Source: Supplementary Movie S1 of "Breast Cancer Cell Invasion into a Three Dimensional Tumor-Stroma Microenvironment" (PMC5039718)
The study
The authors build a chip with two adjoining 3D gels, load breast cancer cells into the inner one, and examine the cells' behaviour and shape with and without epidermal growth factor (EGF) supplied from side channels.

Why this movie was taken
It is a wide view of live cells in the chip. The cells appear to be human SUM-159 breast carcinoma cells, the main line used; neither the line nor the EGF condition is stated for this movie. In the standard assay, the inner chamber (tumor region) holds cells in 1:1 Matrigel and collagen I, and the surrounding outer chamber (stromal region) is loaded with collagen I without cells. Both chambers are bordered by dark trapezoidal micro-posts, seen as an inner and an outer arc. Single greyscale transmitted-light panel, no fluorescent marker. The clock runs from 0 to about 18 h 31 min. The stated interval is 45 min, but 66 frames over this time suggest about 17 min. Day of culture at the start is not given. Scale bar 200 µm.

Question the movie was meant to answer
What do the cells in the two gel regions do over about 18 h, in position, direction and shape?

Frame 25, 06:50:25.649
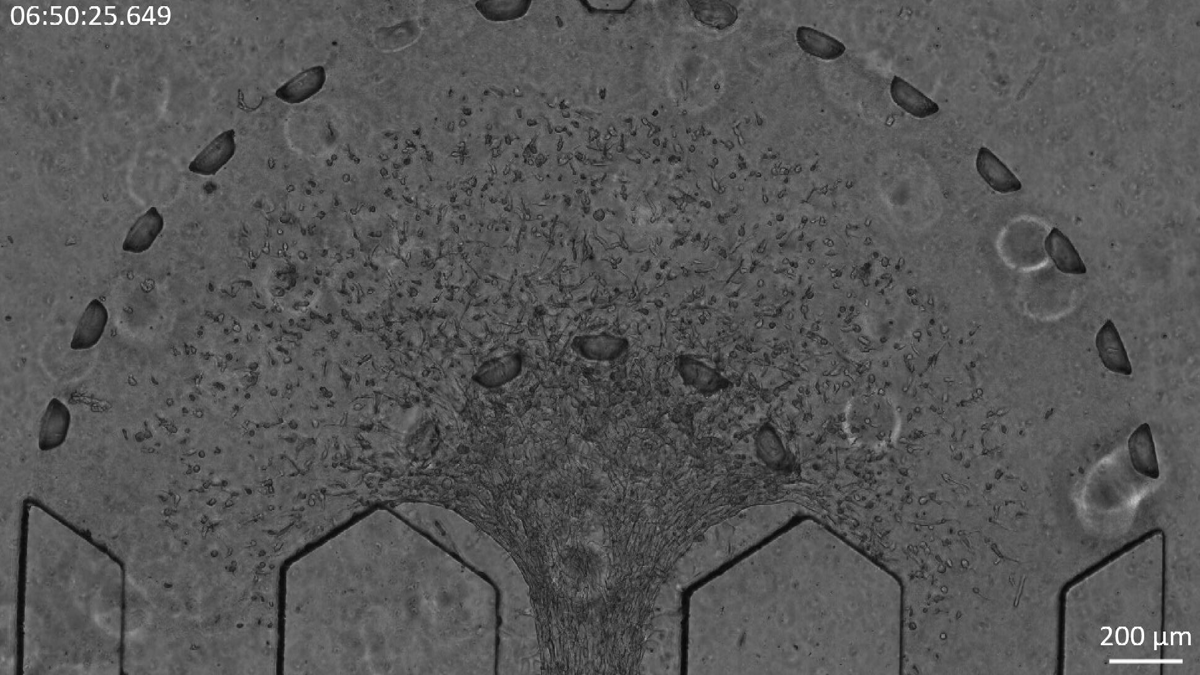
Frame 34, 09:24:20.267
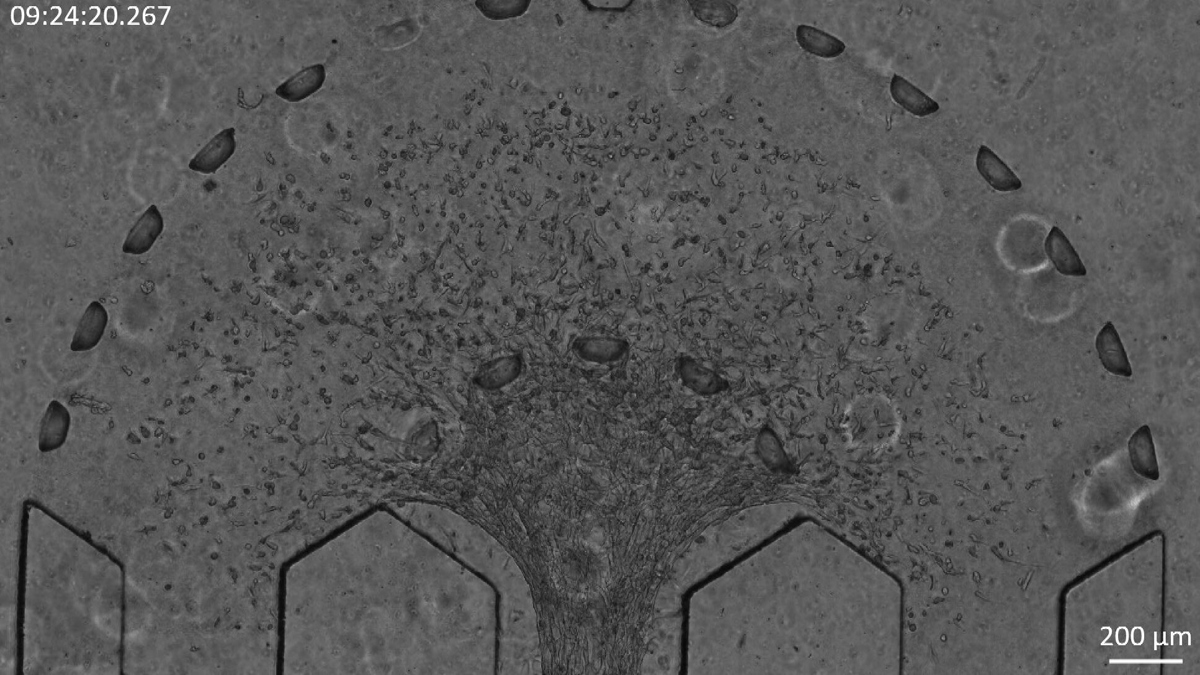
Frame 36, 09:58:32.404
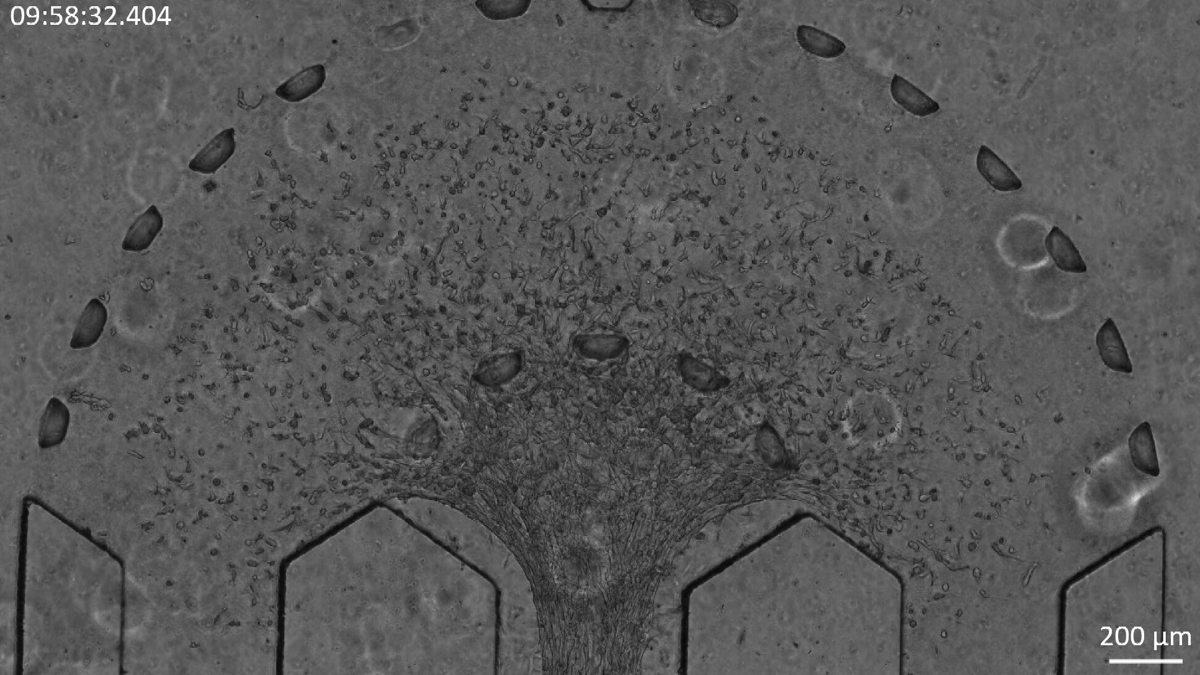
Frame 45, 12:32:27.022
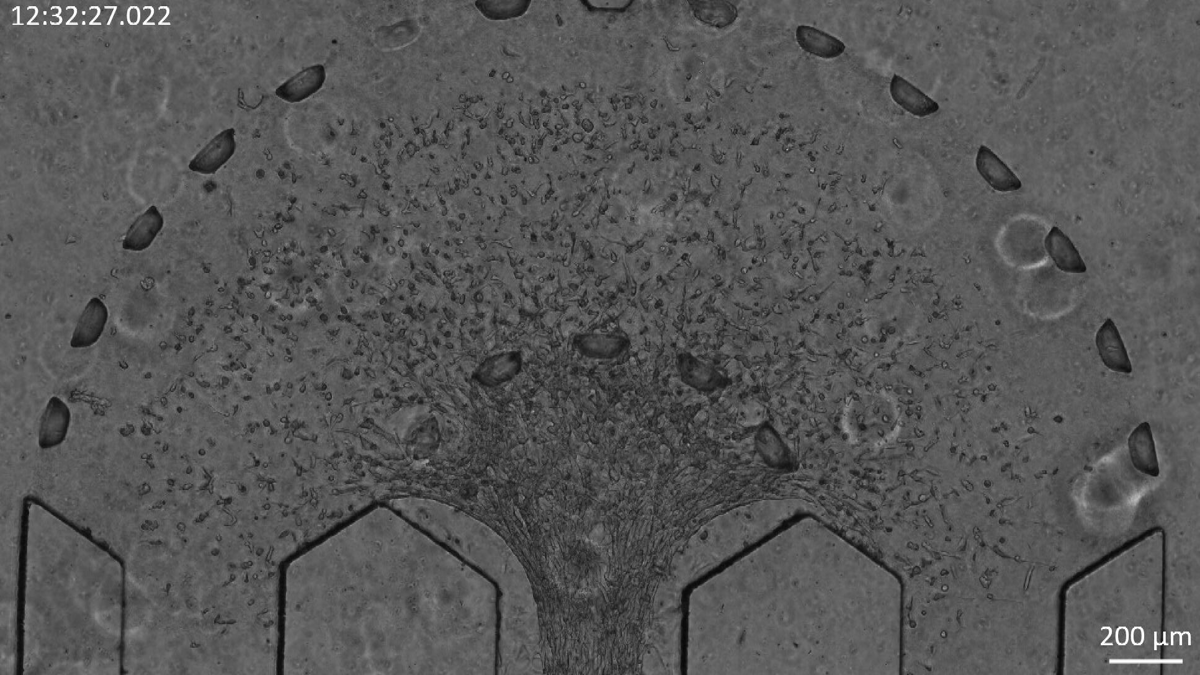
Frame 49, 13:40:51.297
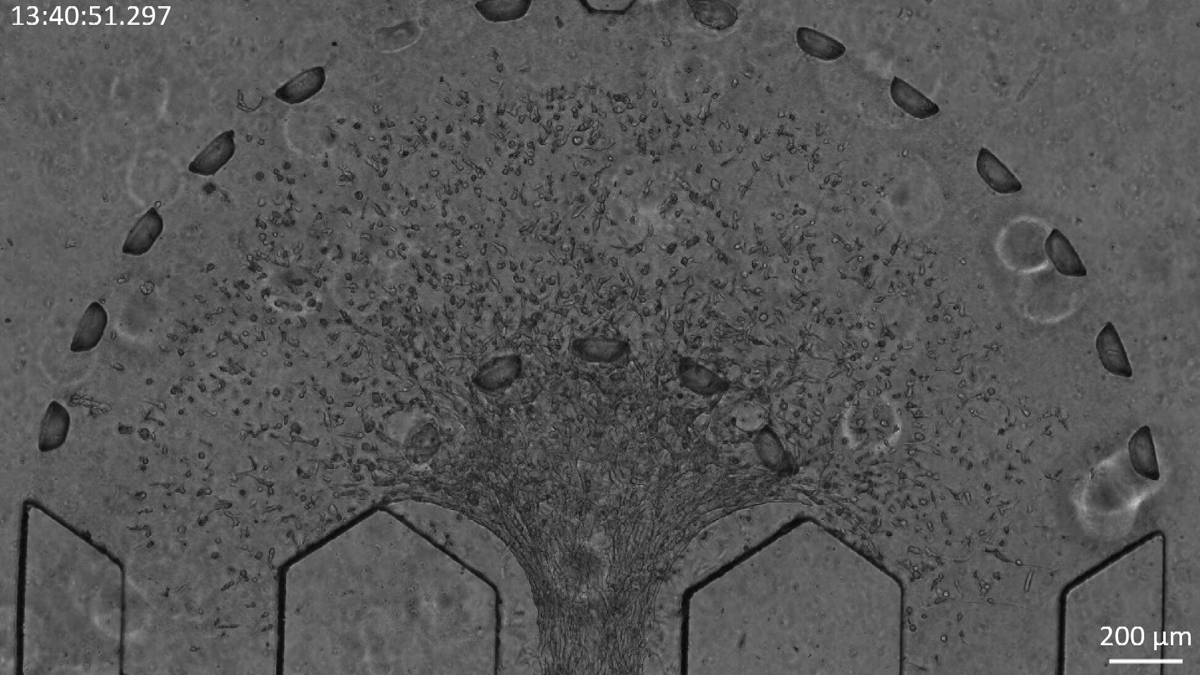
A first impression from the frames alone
A hole opens in the contracting tissue at a spot that already looked different at the start. Seen in frames: a smooth-rimmed clear patch becomes obvious at about 10-12 h and widens to nearly 80 µm. The same gap is already paler and speckled in frame 1, and a small bright spot sits there around frames 27-30, before the rim is clear. Inference: the tissue may fail at a pre-existing weak or cell-poor site such as a bubble, thin gel or poor post adhesion, with traction then enlarging it. This resembles rupture seeded by a defect more than random tearing. Local death or matrix digestion are alternatives. Notes 9-14 describe the hole but not its early precursor.

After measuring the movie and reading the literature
Gap opens where shrinking tumor gel looked pale
In one chip of breast cancer cells, a pale spot between two posts changed little for about ten hours and then opened into a roughly 90 µm clear gap while the surrounding cell-filled gel drew inwards; whether the pale spot was a weak point was not tested.

The cause of this opening could not be tested: there is one hole, in one of four gaps between inner posts, in one movie, with no inhibitor, viability dye or depth image. None of the four other movies opened shows the rim.

The hole itself is real. The inner gel is already drawn into a fan with free arched edges in the first frame, whereas fresh chips are filled to the walls. With the chip wall as reference, a clear, smooth-rimmed patch lies at the tip of the right-hand post. Pale area is noisy but roughly flat for about 10 h, then grows; over five thresholds the slope changes at 10.0-10.8 h, from about 30-100 to 480-670 µm²/h. The final equivalent diameter is about 92 µm. Eight comparison discs drift in brightness but none becomes bright and smooth.

The early pale patch is real too: the later hole centre is paler than 99% of disc positions in the tumor region in frames 1-3, and is the palest of the four gaps measured. That is weak evidence for a weak point. Of the two palest clusters, only one opened; pale places persist anyway; and part of the early patch darkened before the hole formed. The bright spot in frames 27-30 is not distinct.

Tissue beside the hole creeps inwards from frame 13 and moves about 14 µm in frames 49-66, while the mirror region moves about 18 µm inwards from the other side; post and wall show no net sideways motion then. This fits contraction away from fixed posts. Against it as a simple cause, inward motion does not quicken when the area slope changes, and quickens only afterwards; the early shifts are two pixels; and the left side retracts as much with only a small cleft. Digestion, geometry and local death remain possible.

The source paper already reports gaps near microposts in pure Matrigel or collagen, by 'proteolytic or tensional effect', and chose a mixed gel to prevent them. Fig. S3 shows several rounded gaps in its -EGF device, unremarked in the legend. Contractile hole formation in muscle sheets and contractile gel detachment in cancer chips are published. Figs 2 and 7-11 were not opened. What is left as new is the time course and pale forerunner of one gap; the gel used in this movie is not stated. It is a caution for users of the assay, with little new biology.

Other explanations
These are not all exclusive: 1 also invokes contraction and differs only in what picks the site.
1. Geometry alone picks the site (about 0.3): detachment beside a rigid post, the pale patch being its early stage. For: several gaps along the rim in the -EGF device of Fig. S3; cleft at the left post. Against: only 1 of 4 gaps opened widely here, and it was the palest at the start.
2. Matrix digestion as main cause (about 0.2): the paper says 'either by proteolytic or tensional effect'. For: slow opening; fast retraction does not precede it. Against: both sides of the rim move inwards, which digestion alone does not readily give. Untested.
3. Local death or cells leaving (about 0.1): dark specks in frames 24-44 later vanish or reach the rim. Against: specks are there from frame 1, neighbouring tissue moves. No viability marker; untested.
4. Optical blemish, drift or focus change (<0.05): registered, cell-lined rim that changes with neighbouring tissue. Fixed out-of-focus rings do exist elsewhere in the movie.
5. Trapped gas bubble (<0.05): no strong refractive edge at the start; cells lie within the patch.

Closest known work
NEAREST: PMC5039718 (source, opened): gaps near microposts, same chip type and probably same cells, as end points; no time course or precursor.
PMC10008632 (opened by passages): smooth muscle sheets open holes through contractility, modelled as brittle fracture; blebbistatin reduces sheet detachment and delays or blocks the clusters that follow. Same: spontaneous hole, then retraction. Differs: multilayer sheet on a dish, no posts or 3D gel, start attributed to locally high cell concentration.
PMC11323005 (opened by passages): contractile pancreatic cancer spheroids detach collagen gel from chip walls; polydopamine coating prevents it. Differs: other cells, wall detachment by day 7, no hole kinetics.
PMC6702460 (abstract only): fibroblast collagen gel contraction on a microscale platform.
LEFT AS NEW: only the time course of one such gap and the pale patch that came before it.

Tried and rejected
Chained registration on the right post drifted by about 4 px and was replaced by direct matching to the chip wall. The first area measure without hole filling was erratic before frame 44. Template matching of the other inner posts scored low and was not used. Single-frame displacement steps were too coarse, since shifts under one pixel round to zero; three-frame steps were used, with a forward-backward check in a check only. A check gave left-of-hole shifts of -3.6, -12.7 and -15.7 µm over thirds of the movie, and a central-left comparison area moved -3.7, +2.0 and +11.4 µm, so that area is not a still control. Vertical motion is not interpreted. The bright spot at frames 27-30 did not stand out.

